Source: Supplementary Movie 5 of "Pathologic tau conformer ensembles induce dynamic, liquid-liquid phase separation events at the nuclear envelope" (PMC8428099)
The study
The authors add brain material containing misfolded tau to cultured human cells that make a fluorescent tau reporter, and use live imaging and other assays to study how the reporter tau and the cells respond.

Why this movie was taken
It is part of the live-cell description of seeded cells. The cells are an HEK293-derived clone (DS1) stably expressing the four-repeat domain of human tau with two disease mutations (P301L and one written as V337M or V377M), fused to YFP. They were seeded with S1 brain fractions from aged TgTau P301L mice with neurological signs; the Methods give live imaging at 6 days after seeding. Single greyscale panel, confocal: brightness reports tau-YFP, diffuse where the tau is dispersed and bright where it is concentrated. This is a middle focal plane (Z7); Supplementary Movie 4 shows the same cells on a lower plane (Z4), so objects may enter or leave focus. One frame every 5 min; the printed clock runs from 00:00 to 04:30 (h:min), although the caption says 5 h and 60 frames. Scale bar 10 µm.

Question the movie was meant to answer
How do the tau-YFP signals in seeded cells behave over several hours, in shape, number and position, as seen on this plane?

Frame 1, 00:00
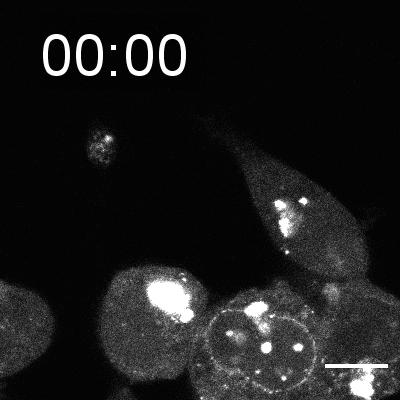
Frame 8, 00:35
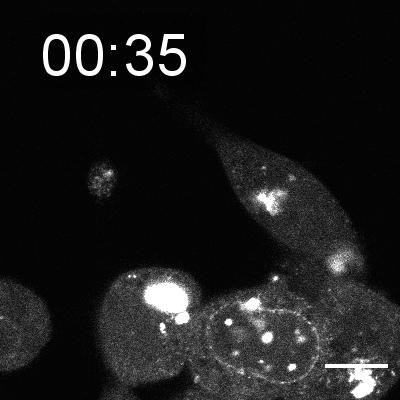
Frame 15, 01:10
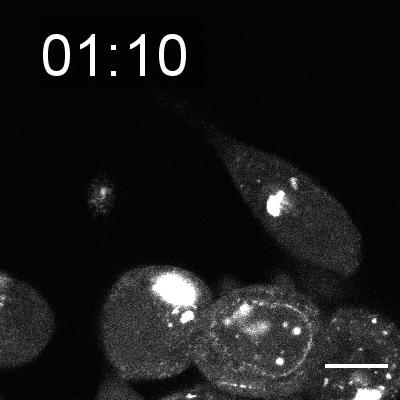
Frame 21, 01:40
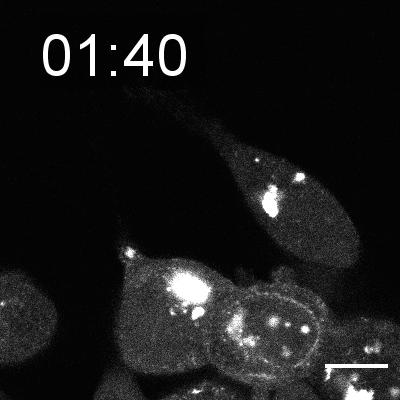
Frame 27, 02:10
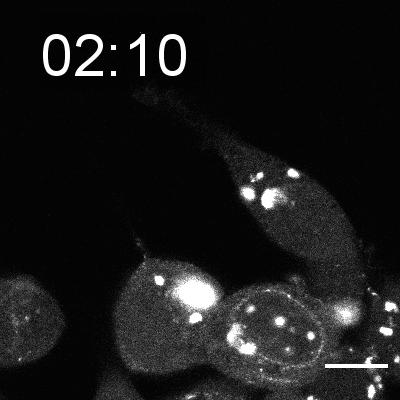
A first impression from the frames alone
A swelling carrying a tau aggregate moves unevenly along a thread, speeding up as the receiving cell draws out a corner toward it. Seen: the swelling covers roughly 5 µm in the first 35 min, only about 2-3 µm in the next 35 min, then roughly 10 µm from 01:10 to 01:40, fastest in the last 10 min. The rounded cell is smooth at 01:20, skewed at 01:30 and drawn to a point at the swelling by 01:40. From the notes, the lower plane shows the thread persists. Inference: uneven speed with cell deformation suggests tension, or a pull from the receiving cell, rather than a constant-speed motor. Aggregate uptake along a thread is of clear interest for cell-to-cell tau spread, but the donor is out of view.

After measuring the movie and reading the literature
Tau-filled swelling surges into cell along thread
In two filmed transfers, a tau-filled swelling on a thin thread moved unevenly and surged just before entering a cell, and in neither did the receiving cell clearly reach out for it beforehand.

What drives this transfer cannot be decided here: no force, membrane or cytoskeleton was recorded, and the donor is out of view. What can be checked is how the swelling moves and whether the receiving cell reaches for it.

Tau inclusions can pass between cells through thin membrane threads. Here a swelling about 5 by 9 µm, holding a bright tau aggregate, crosses to a rounded cell. The uneven motion is real: 5.4 µm in the first 35 min, 2.6 in the next 35, 10.2 in the last 30, with the same track in the plane 3 µm below. Leaving out the contact step, it moves at 0.16, then 0.03, then 0.29 µm/min. So the late surge stands out against the standstill before it, but is under twofold the opening rate. It starts around 01:15-01:20, not only in the last 10 min.

The corner is the weak part. Until 01:35 the facing edge drifts back 0.8 µm within its noise, while the cell body shifts away. The outline jumps 3.8 µm in one frame, on contact, and most of that is the swelling itself. In the lower plane a tapered thread base existed from the start. A small point lingers afterwards. The surge precedes the deformation, so the deformation is not evidence of a pull.

The thread exists on both sides of the swelling and persists after entry, which speaks against phagocytosis of a free body. Thread ahead shortens without lasting folds. Thread texture behind seems nearly stationary, but this failed to decide in the fastest steps. I favour a dilation sliding along the thread; tension remains possible, since HEK293 nanotubes are elastic and tensed.

Movie 7 holds the only independent scorable event: 0.03 µm/min net for three hours, with much back-and-forth, then 0.21 over the last 20 min before contact. The surge is thus seen in 2 of 2 events, and an outline clearly advancing first in 0 of 2. Against me, Movie 7's edge moved 1.0 µm forward in the step before arrival, and its 1.8 µm arrival jump barely exceeds earlier steps.

The paper reports both transfers and shows them in Fig. 1b and Supplementary Fig. 1a; I found no motion or edge analysis. Supplementary Fig. 2 shows only droplet fusion. Tau moving in nanotubes at variable speed is known, about tenfold faster for fibrils. What is left is a late surge of a large swelling, seen twice: a modest lead, cause untested.

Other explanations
1. Tension or a pull from the receiving cell (about 25% as main driver). For: body aggregate moves away from the thread during the surge (x 168→185); the lower thread's 2 µm bow straightens by frame 5; thread straight at frames 21-24; residual point. Against: the surge starts at 16→17, before any point; no outward deformation beyond noise before contact; the bow returns to 1.2 µm at frame 8. Not excluded, since tension need not deform the outline in this plane.
2. The cell retracts its own extension, swelling included (about 10%). For: thread ahead shortens; a side kink seems to move down early. Against: thread continues above the swelling and remains after entry; texture behind it is near-stationary, weakly.
3. Phagocytosis of a free body (under 5%). Z7 alone suggests it; Z4 shows the thread.
4. Focus or drift artefact (under 5%). Both planes agree; by eye the neighbouring cells do not share the motion (not measured).
Motor or actin transport with pauses is one mechanism within the best explanation, not a separate rival. Steps and pauses are normal for motors, so uneven speed does not argue against them.

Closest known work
Nearest: PMC5096005 (opened in passages): tau fibrils in TNTs of CAD neuronal cells, donor to recipient, 2.83 ± 1.99 µm/min, called compatible with actin-based motility. Same: tau moving along TNTs at widely varying speed. Differs: added fibrils, about tenfold faster than this 5 × 9 µm swelling. Left as new: a late surge of a large, shrinking swelling in two events.
PMC8428099 (source, opened): the same event, transfer reported, no motion analysis.
PMC7721367 (opened in passages): endogenous tau aggregates in TNTs; no speed in passages read.
PMC9551289 (opened in passages): HEK293 TNTs are elastic, tension rises with length; makes tension plausible, no cargo motion found in passages read.
PMC6334941 (opened in passages): theory of a large rigid body in a membrane tube, tubes ahead and behind stationary, mobility falls with tension. Fits sliding; not an observation.
PMC9806176 (opened in passages): TNT bending by tweezers; no cargo arrival found.
PMC7018976, PMC11900186: abstracts only, beads or bulges on nanotubes.

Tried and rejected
Thread texture correlation to separate sliding from reeling-in: not decisive. Z4 outline apex caught the thread and a neighbour; only Z7 is used. My first reading that the edge 'recedes then jumps' in both movies was cut back: after comparison with edge noise, the Movie 7 jump is marginal and the main jump is mostly the swelling itself. First Movie 7 tracker jumped objects, replaced in a check. Z7 aggregate track after frame 26 unreliable. Movies 8 and 9 viewed only. Literature searches found no report of a late surge, but cover titles and abstracts only.

